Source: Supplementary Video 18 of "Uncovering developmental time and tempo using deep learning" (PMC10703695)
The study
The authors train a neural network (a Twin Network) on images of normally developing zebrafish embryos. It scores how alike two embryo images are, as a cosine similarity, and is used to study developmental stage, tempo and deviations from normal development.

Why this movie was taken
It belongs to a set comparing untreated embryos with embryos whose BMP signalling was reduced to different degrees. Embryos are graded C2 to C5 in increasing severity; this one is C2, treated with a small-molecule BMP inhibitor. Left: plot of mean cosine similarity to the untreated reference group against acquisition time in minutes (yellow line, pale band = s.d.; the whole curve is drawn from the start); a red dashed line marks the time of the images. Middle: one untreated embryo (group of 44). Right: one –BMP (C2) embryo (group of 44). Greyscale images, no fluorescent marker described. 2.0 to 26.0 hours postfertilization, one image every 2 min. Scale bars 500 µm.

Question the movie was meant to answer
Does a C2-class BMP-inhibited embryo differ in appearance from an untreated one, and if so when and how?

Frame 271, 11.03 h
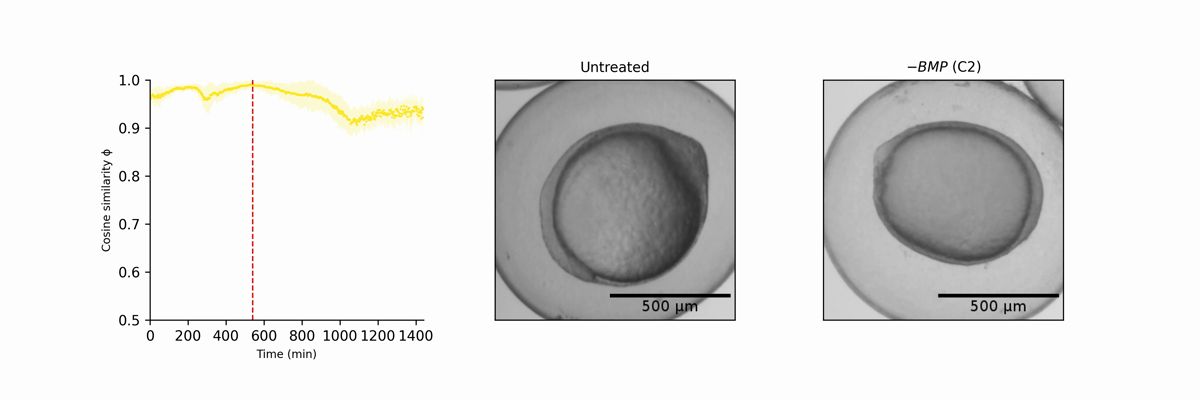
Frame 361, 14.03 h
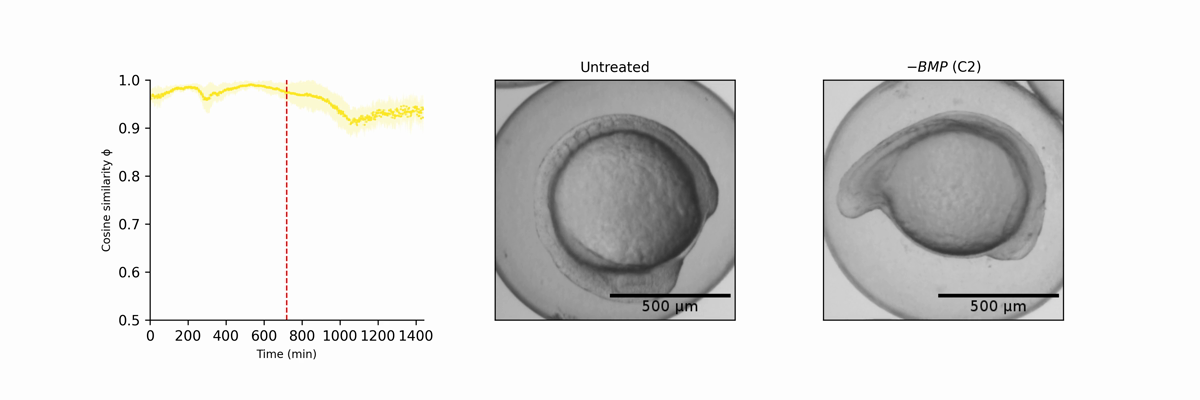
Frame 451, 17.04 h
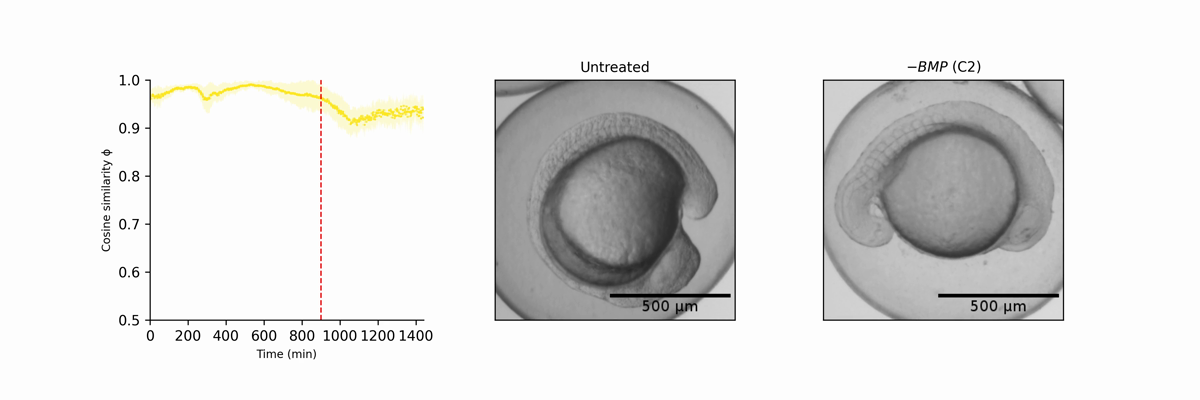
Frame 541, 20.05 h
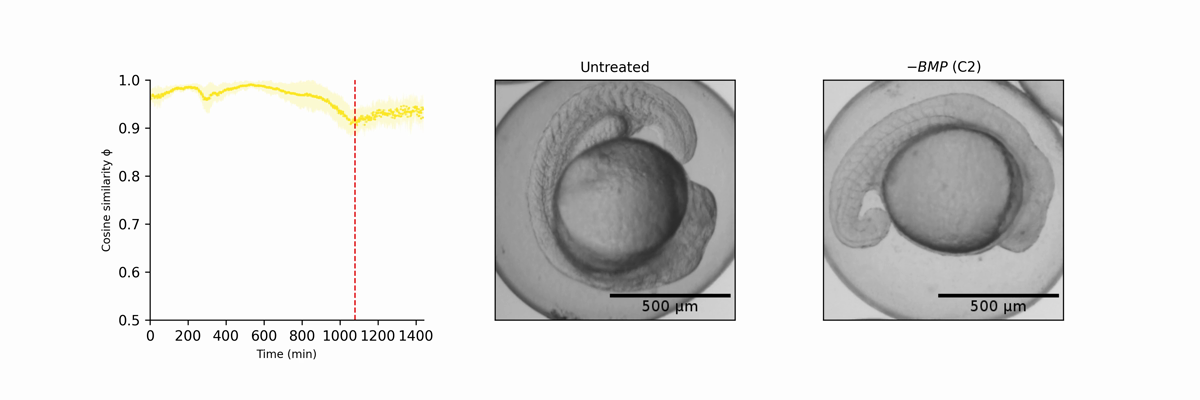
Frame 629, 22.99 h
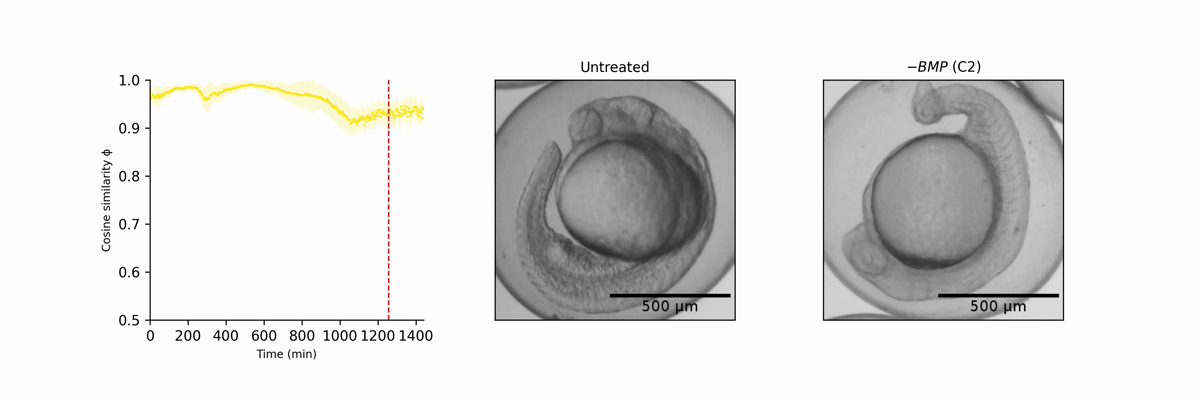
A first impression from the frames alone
The yolk tapers into the tail early, then rounds up, and no yolk extension follows. Seen: at about 11.6–13 h the inhibited yolk is pear-shaped and drawn toward the projecting tail. By 14 h a notch separates tail from yolk and the yolk is round again. It stays round, whereas the untreated yolk makes a finger-like extension at 17.5–19.5 h. The embryo whose yolk is drawn out first is therefore the one that never keeps a posterior yolk process. Inference: axis elongation may pull the yolk out passively, but holding a narrow extension may need ventral posterior tissue to grip it. On this view, forming and maintaining a yolk process are separable.

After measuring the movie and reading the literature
Low-BMP yolk stretches early, then rounds up
In a zebrafish embryo with mildly reduced BMP signalling, the yolk is pulled into a pear shape as the body first lengthens and then rounds up without making the finger-like rear extension that normal embryos make hours later; all five BMP-reduced embryos viewed show the early stretch, so it looks like a mild form of the well-known dorsalized shape change.

What could not be tested comes first: no tissue is labelled, inhibition is not timed, only one C2 embryo is shown, and the outline fit failed to follow the normal yolk extension. Mechanism is therefore inference.

The observation is real. In the C2 embryo the yolk is oval at 11 h and pear-shaped at 11.6-13 h, its dark rim running into the projecting tail base; a notch then frees the tail and the yolk rounds. Aspect ratio rises from 1.03 at 10 h to 1.44 at 12.0-12.3 h, falls to 1.25 at 14 h and is about 1.06 by 19 h, so rounding is slower than first described. Estimated volume stays within about 8% during the stretch but falls about 25% by 19 h; the measure cannot separate bias from loss. No finger appears to 20 h, and at 23.4-26 h there is at most a slight posterior corner, which might be a rudiment. The untreated yolk is near-round until about 16 h, then makes a clear finger.

Taper then rounding is seen in 5 of 5 BMP-reduced embryos viewed (C2, C3, C4, strong inhibition, swirl) and in 0 of 15 wild-type siblings. Swirl is a bmp2b mutant, so the taper is not just a drug effect. The missing extension can be judged fairly only in C2 and C3: 2 of 2 lack it, while about 12 of 15 wild-type siblings show it by 18.5-19.5 h (by eye, unblinded). C4, the strong case and swirl are too malformed. Peak taper is alike in C2 and C3 and larger in C4, one embryo each.

The plainest explanation is dorsalization: excess dorsal convergence and extension stretches the yolk, it recoils as the tail lifts off, and reduced posterior ventral tissue fails to squeeze out an extension. The first reader's view that one yolk process is formed but not maintained goes further than the images: the taper deforms the whole yolk about five hours before the normal extension arises under a free tail. These look like two events; 'gripping' by ventral tissue is untested. A related possibility is that notochord and yolk stay attached for longer (model summarised in PMC3859651).

The source paper pictures an oval -BMP embryo (Fig. 4a) and plots C2 as barely separable (Extended Data Fig. 6), but passages found say nothing on yolk shape. Elongated dorsalized embryos are established knowledge, recalled and not opened. What remains is a description of the sequence in one mild embryo: a new case of a known kind.

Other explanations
1) First reader's reading, that the taper is an early 'yolk process' and that forming and maintaining it are separable. Against: the taper is a broad deformation of the whole yolk peaking at 12 h, about five hours before the normal extension, which arises anew by squeezing of the posterior yolk under a free tail. Not excluded; no test here. About 0.12. 2) Caudal notochord or tailbud stays attached to yolk because BMP-directed ventroposterior mesoderm does not separate them, so the tail drags yolk out (my extension of the Yang model summarised in PMC3859651). For: the rim runs into the tail base. Against: the C2 tail frees itself at about 14 h. Compatible with the best explanation; as main cause about 0.12. 3) Overlapping tail tissue or view angle, no true yolk in the taper. Against: homogeneous clear yolk inside the rim, and the same shape in five embryos at different orientations. No 3D test. About 0.04. 4) Drug effect independent of BMP. Against for the taper: the swirl mutant tapers. For the missing extension it is not excluded, because swirl degenerates. About 0.02 for the taper, 0.1 for the extension.

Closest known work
Nearest opened: PMC10703695 (source, passages and two figures): same experiment, an oval -BMP embryo is pictured; it gives no account of taper, rounding or extension. What is left as new is only the described sequence in one mild (C2) embryo. PMC10250202 EmbryoNet (passages): signalling-defect phenotyping by the same approach; nothing found on yolk shape. PMC3814294 (passages): uses dorsalization classes; no taper-and-rounding account in passages read. PMC3859651 (passages): model in which BMP-directed posterior mesoderm separates caudal notochord from yolk; about ectopic tails, not yolk shape. PMC5773182 Yap1/Wwtr1 (passages): presumptive epidermis and notochord in posterior extension; body stays curved around the yolk; different genes. PMC6776368 (passages): yolk bulge in MZmarcksb, linked to epiboly defects. PMC11845790 (passages): yolk surface gives mechanical support before tail eversion; no BMP yolk-shape result in passages read. From memory, not opened: the original dorsalized-mutant screen papers (elongated embryos) and Virta and Cooper on yolk extension mechanics; these may already contain the finding.

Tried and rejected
Overlap artefact (rim and homogeneous yolk argue against; no 3D). Rotation (orientation steady until about 23 h, after the event). Automatic measurement of the untreated extension (ring fit failed, not used). Volume conservation through rounding (measure falls about 25%, cause unresolved, not claimed). A strict severity scale (C2 1.44 and C3 1.46 are alike; only C4 clearly larger; one embryo each). C4 as a second case of missing extension (dropped: too malformed).

